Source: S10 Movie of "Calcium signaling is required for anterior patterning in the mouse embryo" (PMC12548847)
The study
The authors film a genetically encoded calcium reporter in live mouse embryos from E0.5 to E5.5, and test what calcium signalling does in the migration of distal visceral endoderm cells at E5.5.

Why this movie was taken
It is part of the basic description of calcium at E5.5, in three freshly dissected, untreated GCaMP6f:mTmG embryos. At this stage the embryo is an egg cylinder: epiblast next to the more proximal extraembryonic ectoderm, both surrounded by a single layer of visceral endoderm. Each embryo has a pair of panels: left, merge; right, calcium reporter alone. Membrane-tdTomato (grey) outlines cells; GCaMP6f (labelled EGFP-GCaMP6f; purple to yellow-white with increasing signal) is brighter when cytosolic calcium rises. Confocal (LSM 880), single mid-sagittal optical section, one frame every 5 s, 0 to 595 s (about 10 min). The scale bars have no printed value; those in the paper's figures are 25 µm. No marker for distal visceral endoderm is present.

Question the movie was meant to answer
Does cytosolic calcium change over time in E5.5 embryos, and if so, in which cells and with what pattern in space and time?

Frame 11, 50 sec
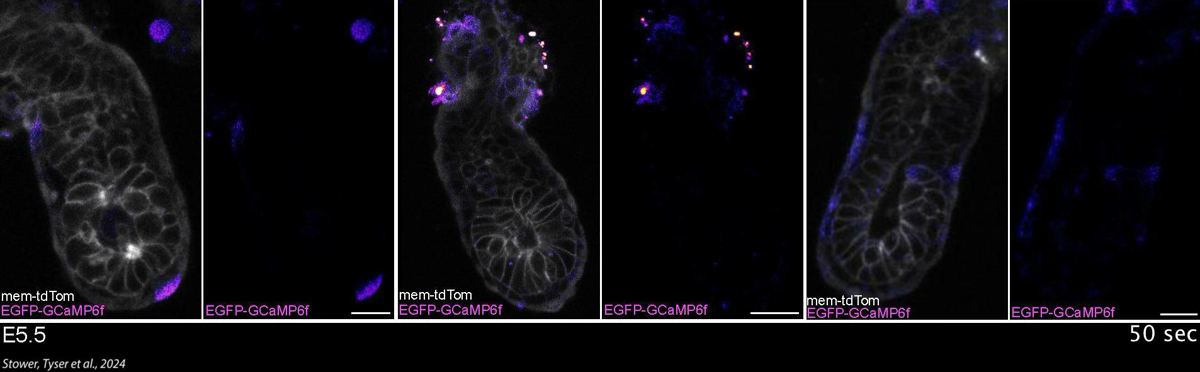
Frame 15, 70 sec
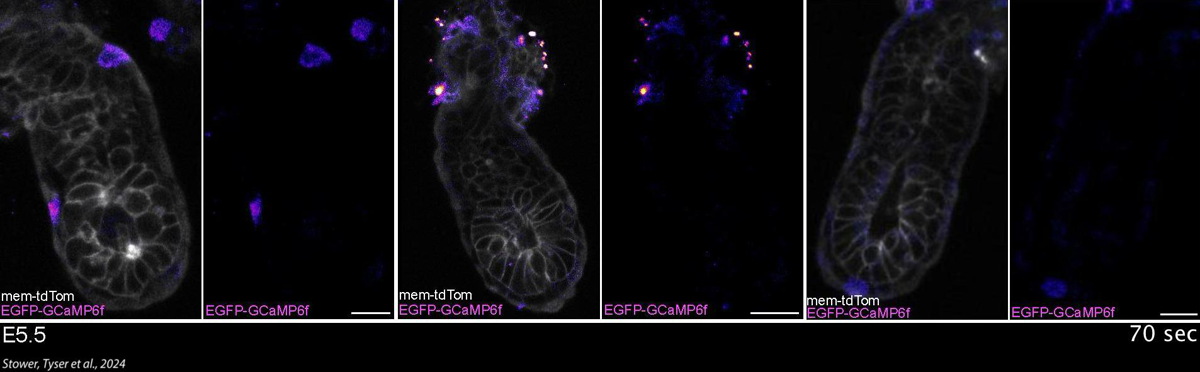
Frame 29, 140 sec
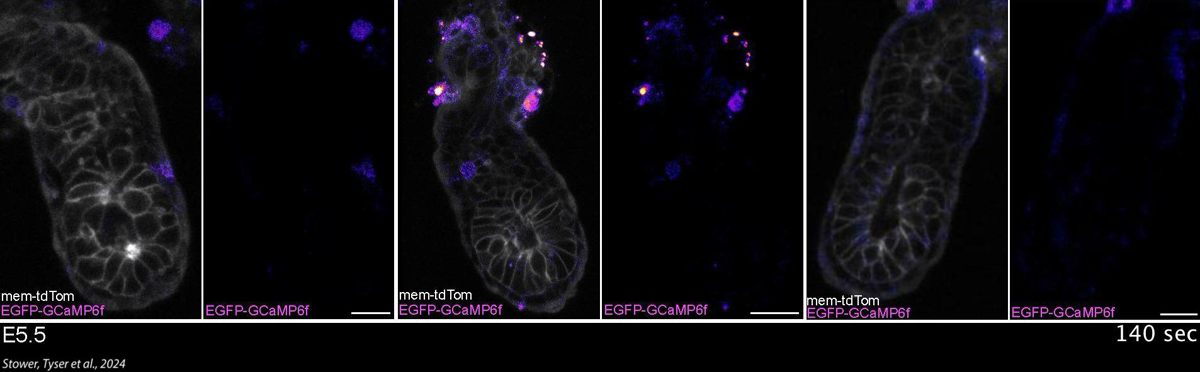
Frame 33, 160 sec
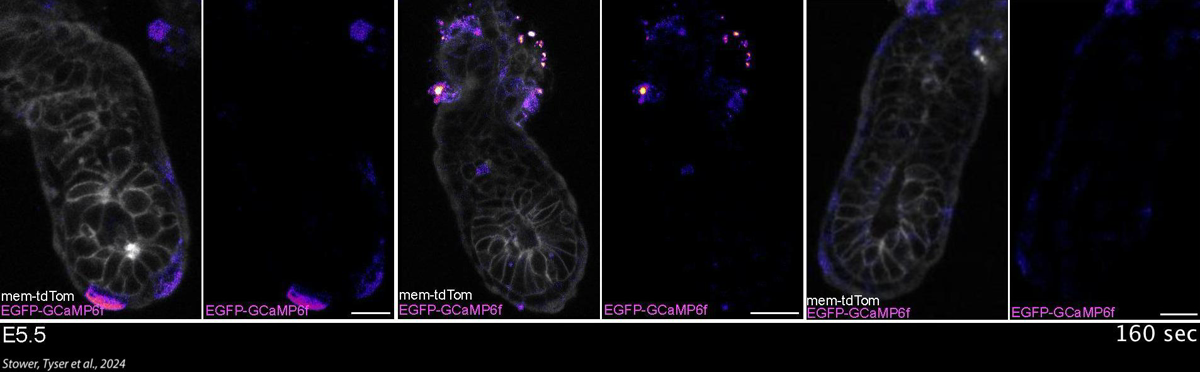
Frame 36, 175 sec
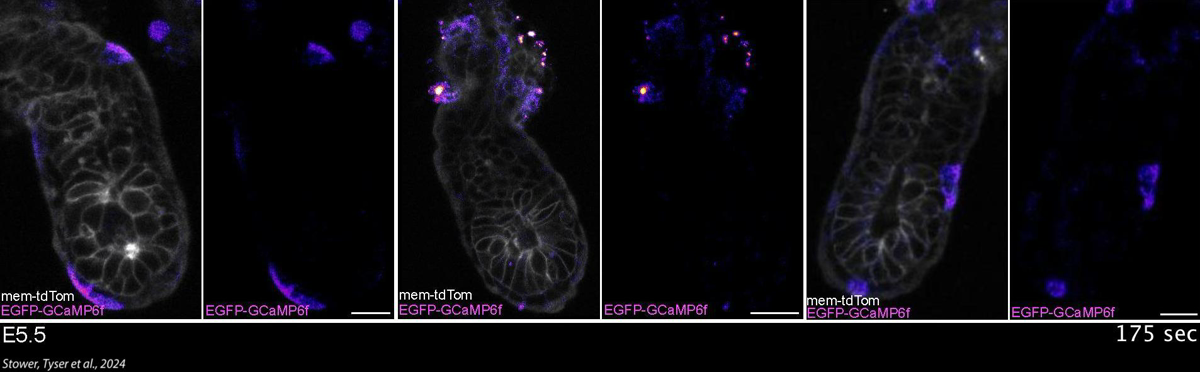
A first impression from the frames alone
A boundary pair fires repeatedly, and its order appears to reverse. Seen: the compact proximal cell is lit around 50, 100, 170, 285 and 575 s. The tapered cell just distal to it is lit around 75-85, 175, 190-205, 305, 400 and 545 s. Proximal leads distal at 170-175 and 285-305 s, but distal leads proximal at 75-100 and 545-575 s. The notes stressed only the shared order. Inference: mutual excitation, or a common drive with variable thresholds, fits better than a fixed one-way relay. Assigning positions to the same two cells is by eye.

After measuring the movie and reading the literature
Neighbouring cells blink in no fixed order
Two touching cells in the outer layer of one mouse embryo give repeated calcium pulses and swap which comes first, but such swaps are just as common between distant cells, so they do not show that the two cells excite each other.

What is untested comes first. No movie here perturbs this pair or follows it for longer, so neither coupling nor independence is proved.

The visceral endoderm of the E5.5 mouse embryo flickers with calcium. The first reader saw two adjoining cells at the epiblast-extraembryonic boundary firing repeatedly in an order that reversed, and inferred mutual excitation or a shared drive.

The events are real. The embryo hardly moves, and the same two territories, a compact proximal cell (P) and a tapered distal one (D), light up throughout. P peaks seven times and D six. The reader missed faint P events at 380 and 480 s. D starts after the nearest P event in four of six cases (by 4, 19, 20 and 19 s) and before it in two (24 and 29 s). The 4-s case is below the frame interval. So the order does change, though less evenly than described.

The inference is not supported. Median intervals are 95-150 s in 31 of 42 endoderm territories in three embryos, so near-coincidences are expected. Both orders within 30 s occur in 12 of 29 adjacent pairs and 94 of 212 distant ones: swapping the lead is not a mark of contact. All six D onsets lie within 30 s of P, with p 0.15; a fixed lag gives p 0.23. In the late reversal D fired 29 s before P, yet P's interval was 97 s, after 95 and 98 s, so D did not visibly shift it.

Several results point the other way. P's shortest interval, 55 s, contains a D event, so the early reversal could be triggered. Six of 27 ROI and threshold settings give p<0.05 for the pair, median 0.225. Power was 37% for simulated mutual excitation and 73% for a strict relay. An earlier sign that adjacent pairs are associated more often than distant ones depended on how territories were merged and vanished without same-frame events; I withdraw it.

The paper already reports neighbours firing sequentially in small groups, at similar periods, without directional bias, and suggests local interconnectivity. Fig 2D' seems to contain an uncommented swap between two exVE cells. Changing phase between oscillators of similar frequency is modelled in PMC5226819, and local spikes and variable wave origins are known in fly discs, PMC5317010. What remains is the lag of one pair, cycle by cycle. I score it low: a correct detail whose proposed mechanism this movie cannot establish. Longer volume recordings with a gap-junction or purinergic block would decide it.

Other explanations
1. Weak one-sided influence P->D with failures (~20%). For: 4 of 6 D onsets 4-20 s after P; correlation peak at +20 s; 6 of 27 settings p<0.05. Against: fixed-lag p 0.23; 2 of 6 P events with time to be followed (98, 475 s) have no D within 60 s.
2. Mutual excitation, the reader's view (~10%). For: both orders, 6 of 6 D within 30 s of P, and the 55-s P interval after D. Against: p 0.15; late reversal fits P's own 97-s interval; both orders no commoner in neighbours. Test power only 37%.
3. Common drive with variable thresholds (~7%). For: onsets 4 s apart at ~170 s (1 of 6). Against: lags of 19-29 s in the other 5; next distal cell Q not locked (p 0.36-0.64). A driver outside the section is untestable.
4. Different cells or drift (~3%). Against: footprints and registration. The patch at 175 s is weighted to D's distal part (202 v 97) and could include an overlapping cell or reflect scan timing.

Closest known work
Nearest: PMC12548847 (source, opened): same cells, neighbours firing sequentially, similar periods, no directional bias. Left as new: only the per-cycle lags of one pair and the finding that swaps are as common in distant pairs.
PMC5317010 (opened, passages): Drosophila discs, spikes among neighbours, repeated waves from randomly positioned origins; differs in species and in large coordinated waves.
PMC5226819 (opened, passages): model; phase waves from small phase shifts between cells of nearly equal frequency, most sensitive cells lead; theory, not embryo.
PMC6299091, PMC6180170 (not opened; abstracts in search only): gap-junction-synchronised oscillations in feather mesenchyme; hepatocyte calcium patterns.

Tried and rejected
Drift or cell swapping. Repeated frames: no near-zero frame difference. Q->P->D chain: lags not beyond shuffle. WITHDRAWN from my first version: 'adjacent pairs are more often associated than distant ones' (5/29 v 9/212, Fisher 0.016). It depends on ROI merging (2/25 v 8/170, p 0.62, at a looser cut; 6/29 v 9/212, p 0.004, at a stricter one) and disappears without pairs containing same-frame events, which may be one cell split in two or signal bleed (0/15 v 5/187; dropping them also removes truly synchronous pairs). My first power check showed the nearest-lag statistic has almost no power (0.25-6%), so its null result carries little weight; within-30-s and fixed-lag statistics replaced it. The automatic outline missed embryo 3's right flank; a hand-drawn path was used.

